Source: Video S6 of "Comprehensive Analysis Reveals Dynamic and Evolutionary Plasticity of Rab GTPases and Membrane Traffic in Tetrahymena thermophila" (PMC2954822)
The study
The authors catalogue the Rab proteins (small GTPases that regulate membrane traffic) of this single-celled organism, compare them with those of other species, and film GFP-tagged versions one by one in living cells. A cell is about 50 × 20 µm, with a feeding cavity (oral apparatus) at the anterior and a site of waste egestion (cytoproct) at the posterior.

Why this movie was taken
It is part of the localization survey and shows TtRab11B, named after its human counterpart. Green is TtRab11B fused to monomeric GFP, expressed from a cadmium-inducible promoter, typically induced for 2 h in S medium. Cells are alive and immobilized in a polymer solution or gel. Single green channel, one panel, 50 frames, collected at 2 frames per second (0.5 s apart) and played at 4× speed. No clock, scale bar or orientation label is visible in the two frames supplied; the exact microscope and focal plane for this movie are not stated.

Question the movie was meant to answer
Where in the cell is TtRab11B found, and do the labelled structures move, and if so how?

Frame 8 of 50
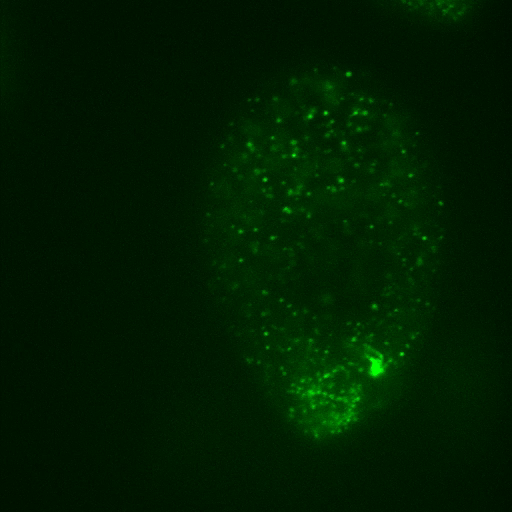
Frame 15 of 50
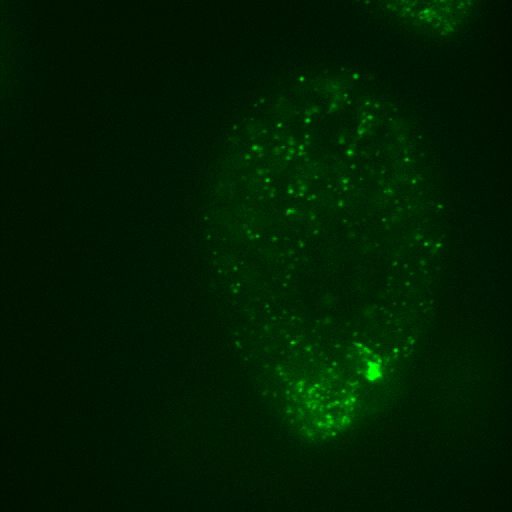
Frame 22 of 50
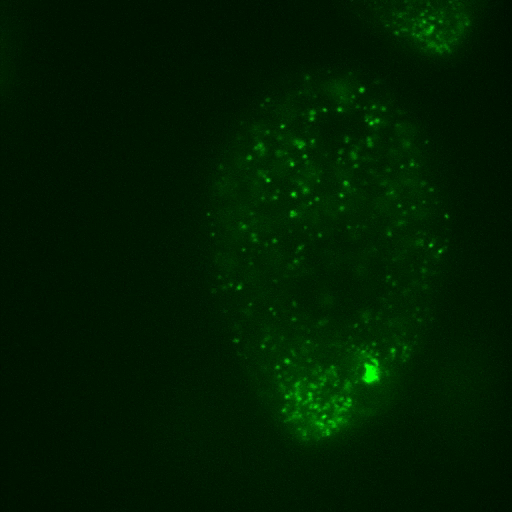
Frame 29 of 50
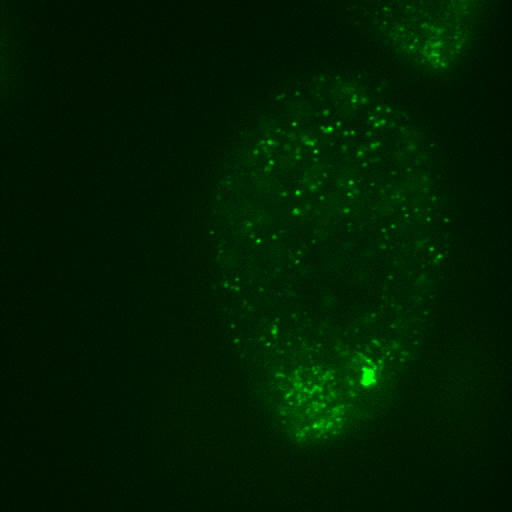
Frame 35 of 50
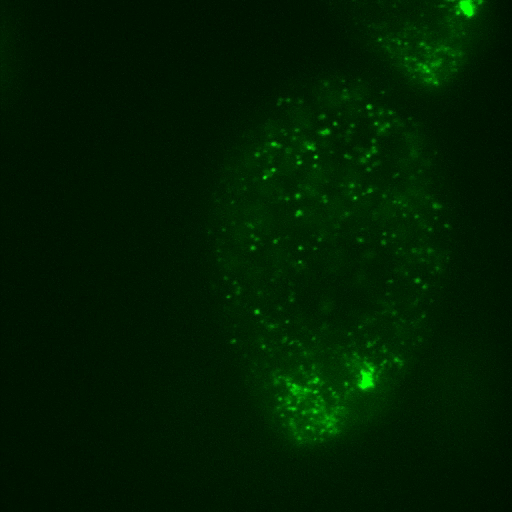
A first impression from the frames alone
The inward strand is sometimes double, suggesting two edges or ribbons of one oral structure. Seen: at frames 8-9 and again at about frames 26-30, two short, nearly parallel strands leave the hub less than about 1 µm apart. Between these episodes there is one bright curved strand (about frames 10-17) and then a hook. Established: in Paramecium, recycled disc-shaped vesicles line up along cytopharyngeal microtubule ribbons to supply nascent food vacuoles, and Tetrahymena has a deep fibre at its oral apparatus. Inference: the pair could be vesicles on neighbouring ribbons, or two walls of a flattened membrane such as a cytopharynx or nascent phagosome. The notes describe recurring strands but do not interpret the double geometry.

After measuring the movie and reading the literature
Two Rab11B strands briefly converge at the mouth
In one cell, for about four seconds, two short Rab11B-labelled strands left the bright spot at the mouth about one micrometre apart and drew closer, probably membrane vesicles on neighbouring fibres that the paper already describes; the second reported pair was not there.

Nothing in this movie can test whether the strands lie on oral microtubule ribbons or bound a forming food vacuole: there is one colour, one plane and no marker. What can be tested is whether a pair of strands is there. One of the two reported episodes is, in one cell.

Tetrahymena feeds by forming food vacuoles at the base of its mouth, and each needs membrane. Rab11B marks a bright hub there with strands running inward. After registering the movie on the hub, I found a main strand and a shorter lower arm between about frames 5 and 14. At a fixed distance beyond the hub's corner, 8 of 50 frames show two peaks, against 7 of 750 measurements turned to other directions round the same hub. A stricter cut leaves only frames 6 and 10. The lower arm is more elongated than nearly all of 297 puncta at frames 6, 7, 9 and 10, borderline at 5 and 8, and ordinary at 11 and 12.

The gap falls from about 9 to 6 pixels, roughly 1.25 to 0.8 µm on an inferred scale, then widens at frame 14. The main strand hardly moves meanwhile, so drift is not the cause. The arms converge more than they run parallel.

The second episode, frames 26-30, fails in all five frames. The apparent partner is the saturated hub's upper edge, haze and one isolated dot.

On the main strand, the pattern moves inward at frames 11-25 in 14 of 14 frame pairs, about 0.2 µm/s. This was not so after frame 25 (11 of 24), and was weaker during the pair itself (6 of 10). The lower arm gave no usable direction. My preferred account, vesicles on two neighbouring fibres, is therefore an inference at about 60%. A single docking tubule or vesicle cluster is the main rival. Two walls of a flattened membrane is unlikely but not excluded.

The source paper covers most of this. It describes vesicles moving along fibres from the oral base, mostly towards it, and names the deep fibre. Its still of a Rab11B cell shows several prongs, and RabD32 lies on two parallel tracks. The Western blot and the tree add nothing on geometry. The second cell shows diverging projections, and three movies of other Rabs show no pair in the frames viewed. The Paramecium ribbon work was not retrieved.

What is left as new is the timing and closing of one pair in one cell. Low interest.

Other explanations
(1) A single mobile vesicle cluster or tubule docking at or leaving the hub's inner corner, no second track: 25%. For: a bright dot sits there from f1, the arm is only ~4-6 px long, its angle changes, elongation is ordinary at f11-12. Against: clearly elongated at f6, 7, 9, 10. (2) Two walls of a flattened membrane, cytopharynx or nascent phagosome: 8%. For: arms close into a wedge at f9-12. Against: unequal arms that move independently; no vacuole seen forming; not tested with beads. (3) Rotation of one ribbon changing its projected width: 5%. Against: main strand stays in place relative to the hub while the lower arm moves 3.75 px. (4) Hub edge, saturation or chance alignment: about 2% for f5-12 (near-hub null 0.9% per frame), but the favoured account, about 80%, of the claimed second episode.

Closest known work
PMC2954822 (opened; the source and the nearest): same protein, same strands, fibres in the plural, inward movement, prongs in Fig S4D. Left as new: only the timing, about 1 µm spacing and convergence of one pair in one cell. PMC3382179 (opened by keyword): tubulin isotypes in Tetrahymena; GFP-BTU2 labels the oral apparatus; the passages returned say nothing on paired oral fibres. PMC4719566 (not opened; abstract opening only): basal bodies. Paramecium electron microscopy of disc-shaped vesicles on cytopharyngeal ribbons is background knowledge; the source cites ref 39 for Paramecium membrane retrieval and supply. It was not retrieved and was not tested against.

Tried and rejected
Recurrence at f26-30: 0 of 5 frames. Hub corner as the whole account of f5-12: rejected, the lower peak persists beyond it and the near-hub null is 0.9%. Drift: rejected. Results against my reading: stricter cut leaves only 2 of 50 frames (f6, f10); the gap reopens at f14; no inward movement after f25; 6 of 10 pairs inward during the pair; lower-arm direction unusable because hub halo dominates; elongation ordinary at f11-12. The control lane's best shift was 0, but it holds few moving structures, so it is a weak control. Width of the main strand (4-7.5 px) is too variable to call a double edge, and it is narrow at f26-28. Earlier speed of -1.0 px/frame (0.5 px steps) is replaced by -0.75 (0.25 px steps).

